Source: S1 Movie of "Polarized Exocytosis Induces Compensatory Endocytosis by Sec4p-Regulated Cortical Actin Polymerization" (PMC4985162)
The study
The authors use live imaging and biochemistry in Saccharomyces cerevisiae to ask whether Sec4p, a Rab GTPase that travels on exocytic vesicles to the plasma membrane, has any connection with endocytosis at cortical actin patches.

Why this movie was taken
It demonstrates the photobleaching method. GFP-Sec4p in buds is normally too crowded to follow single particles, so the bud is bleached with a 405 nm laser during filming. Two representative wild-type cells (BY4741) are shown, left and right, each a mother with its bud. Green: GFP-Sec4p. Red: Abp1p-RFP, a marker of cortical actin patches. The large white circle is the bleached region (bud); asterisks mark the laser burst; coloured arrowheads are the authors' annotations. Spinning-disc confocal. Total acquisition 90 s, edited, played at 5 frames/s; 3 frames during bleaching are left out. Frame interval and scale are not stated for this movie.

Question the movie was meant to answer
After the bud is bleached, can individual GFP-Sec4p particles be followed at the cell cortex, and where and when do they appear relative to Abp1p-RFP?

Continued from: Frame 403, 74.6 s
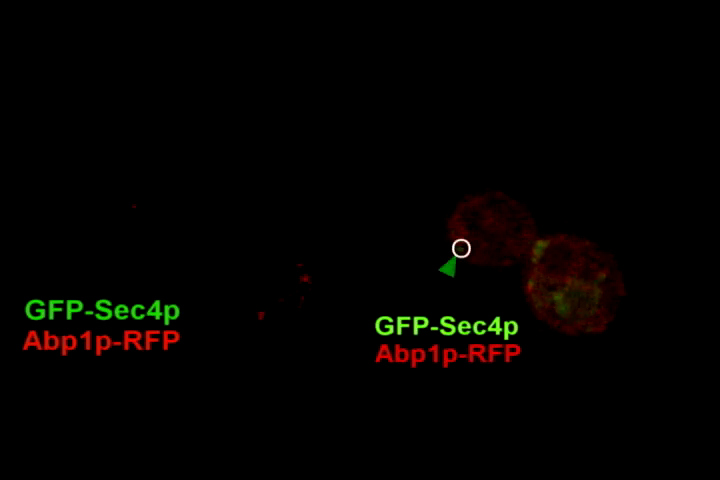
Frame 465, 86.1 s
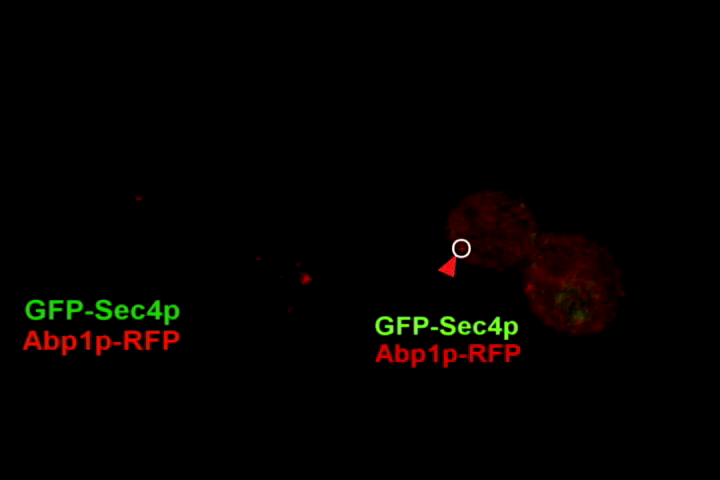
Sec4p at the brighter cell's third site completes the same order as the earlier ones. The Sec4p speck waits alone through 78.5 s, about 10 s in all; endocytic actin joins it by 80.4 s, with Sec4p brightening in the same image; and by 84.2 s Abp1p is left with only a trace of Sec4p, and stays in place through 86.1 s. Sec4p is probably released during the actin phase, perhaps by GDI extraction. Sec4p deeper in the mother persists but dims, so bleaching may contribute, though it cannot explain the rise of both signals. The mother's flank shows a similar exchange: its Sec4p punctum fades almost completely by 79 s while Abp1p there stays strong.

That mother's Sec4p cluster at the neck-facing cortex extends to the bud side of the neck by about 82 s, breaks into fragments by 84.2 s and is almost gone by 86.1 s. Vesicles are probably entering the bud or fusing at the neck, but none can be followed to the bud cortex. A faint unmarked spot on the bud's neck side shows mixed Sec4p and Abp1p from about 79 s, without a clear order.

In the dimmer cell, one bud Abp1p patch persists while a neighbour appears at 80.4 s and fades, consistent with continuing endocytic turnover.

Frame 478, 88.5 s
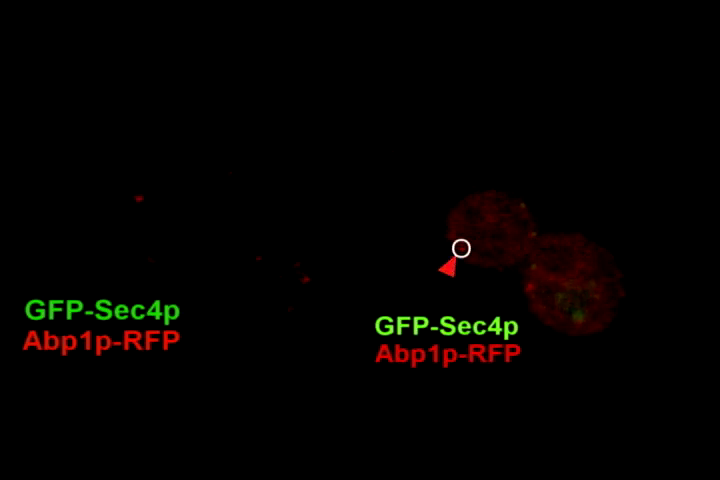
Endocytic actin keeps turning over in the dimmer cell. At the bud's most prominent patch, Abp1p shrinks and fades between 86.1 and 88.5 s, probably as its actin disassembles. Over the same interval, Abp1p strengthens at the mother's far pole by 87.8 s and holds there, and very faint traces appear elsewhere on that mother's cortex. These opposite changes argue against uniform bleaching, although a slight focus shift could favour one part of the cell. No Sec4p is visible at these patches, so they cannot test the Sec4p-first order.

In the brighter cell, the third site still carries Abp1p, only somewhat below its peak of a few seconds earlier, and Sec4p does not return, consistent with a site late in its actin phase. Its actin has not yet disassembled. The neck-side bud spot remains faint and still shows no clear order. Sec4p deep in that mother remains weak, so a failure to see new particles now says little about whether they still arrive.

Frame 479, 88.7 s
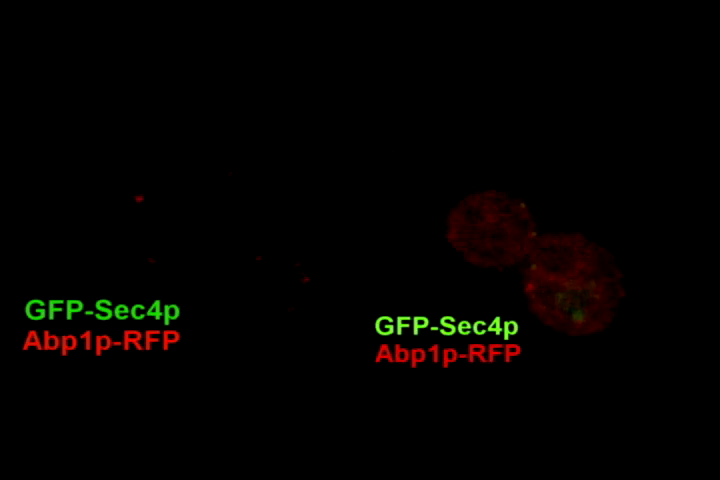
Endocytic actin has now left the brighter cell's third site, so it ends as the earlier tracked sites did, with Sec4p first and Abp1p last. The Abp1p spot still visible at 88.5 s is gone from that stretch of bud cortex in the next image. The Abp1p patch on the mother near the neck and the faint spots around the neck barely change, so bleaching or a large focus shift is unlikely to explain the loss. It is probably actin disassembly after scission. Images arrive about 1.3 s apart, so the loss may have been less abrupt than it looks.

In the dimmer cell, Abp1p keeps falling at the bud's main patch, while a faint Abp1p spot on the mother's cortex, below its far-pole patch, starts to strengthen.

Across the movie, Sec4p recurrently precedes endocytic actin and leaves during its phase. This supports a link with endocytosis, but not a mechanism: recruitment to the site followed by GDI extraction, or a vesicle docking and fusing beside it, could both give this order.

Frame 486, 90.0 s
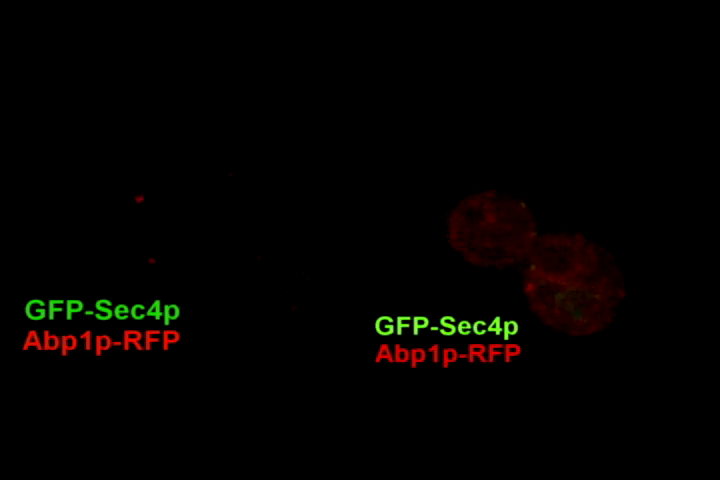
Endocytic actin is lost from the dimmer cell's bud while it holds or grows on the mother. The bud's main Abp1p patch, already shrinking, is down to a trace in the image that arrives at about 88.9 s, and its fainter neighbours weaken too. In the same image the mother's far-pole patch keeps its full brightness, and the faint spot below it on the same cortex becomes a distinct patch, then both hold to 90.0 s. The fading of the main bud patch was under way for several seconds, so actin disassembly is likely there. That the other bud spots drop in step suggests that a small focus tilt, favouring the mother's far side, also contributes.

In the brighter cell, the punctum of Sec4p deep in the mother fades sharply by 90.0 s, while the Abp1p patch near the neck persists. That Sec4p may have moved out of plane or dispersed, with GFP bleaching contributing, since the neck spots also dim slightly.

No Sec4p returns to any tracked site, but so little GFP remains that this cannot show that recruitment or delivery has stopped.

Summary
Polarised secretion in these yeast cells concentrates Sec4p in the bud, while Abp1p marks the actin phase of nearby endocytosis. From other work, Myo2p carries Sec4p vesicles along actin cables into the bud, where they tether through the exocyst for about 5 s before fusing (PMC9671497). The pulse darkens GFP in the brighter cell's bud by 11.7 s and in the dimmer cell's by 13.0 s, yet Abp1p patches continue to turn over. In the dimmer cell, a Sec4p particle appears at the neck at 15.8 s and lies inside the bud by 18.7 s. It probably settles at the upper cortex (24.5 s), where Abp1p joins Sec4p (from about 32 s) and outlasts it (from 37.3 s). The flank site shows the same order (about 29–62 s). The brighter cell repeats it three times (20.6–38.6, about 35–61.7 and 68.2–88.7 s). Little GFP-Sec4p remains at 90.0 s.

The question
Yes at the cortex, less so for the journey there. Five author-marked sites show Sec4p first, then Abp1p at or beside it, then Abp1p alone, with little movement between stages. The dimmer cell shows this best: its upper-cortex site at 24.5, 35.8 and 38.6 s, and its flank site at 47.3, 54.9 and 58.8 s. The brighter cell's third site (74.6, 80.4 and 84.2 s) agrees but is very faint. Each image covers about 1.3–1.4 s, taking the stated 90 s total, so durations are approximate: Sec4p waits alone for roughly 7–12 s at four sites and 24 s at the flank. GFP bleaches throughout, but both sites in the dimmer bud lose Sec4p within one or two images, faster than that. Chosen sites give no frequency. Recruitment to the endocytic membrane cannot be separated from vesicles docking and fusing beside it, though these waits exceed the reported tethering time of one vesicle.

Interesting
First, the particle crossing the dimmer cell's neck (15.8–24.5 s) probably reaches a site that later assembles Abp1p. Delivered vesicles might supply Sec4p to, or help position, endocytic sites. Confidence is low to moderate, because continuity along the cortex is uncertain. Photoactivating Sec4p in the mother while imaging an exocyst subunit and the early coat protein Ede1p would test it.

Second, Sec4p gathers at the brighter mother's neck-facing cortex (a punctum at 38.6 s, a cluster at 74.6 s), reaches the bud side of the neck by about 82 s and fragments by 84.2 s. Vesicles may queue at the neck or deliver there. The gathering is clear, its cause is not. Imaging Sec4p with Myo2p and a septin, and blocking Myo2p transport, could separate these.

Third, Sec4p brightens as Abp1p arrives, most clearly at the brighter cell's second site (45.3 s), and then drops. GFP-Sec4p on a single tethered vesicle is reported to stay roughly constant (PMC9671497), so more Sec4p may join as actin assembles. Focus could raise both signals; confidence is low to moderate. Faster two-colour imaging with actin assembly blocked by latrunculin would test whether the rise depends on actin.

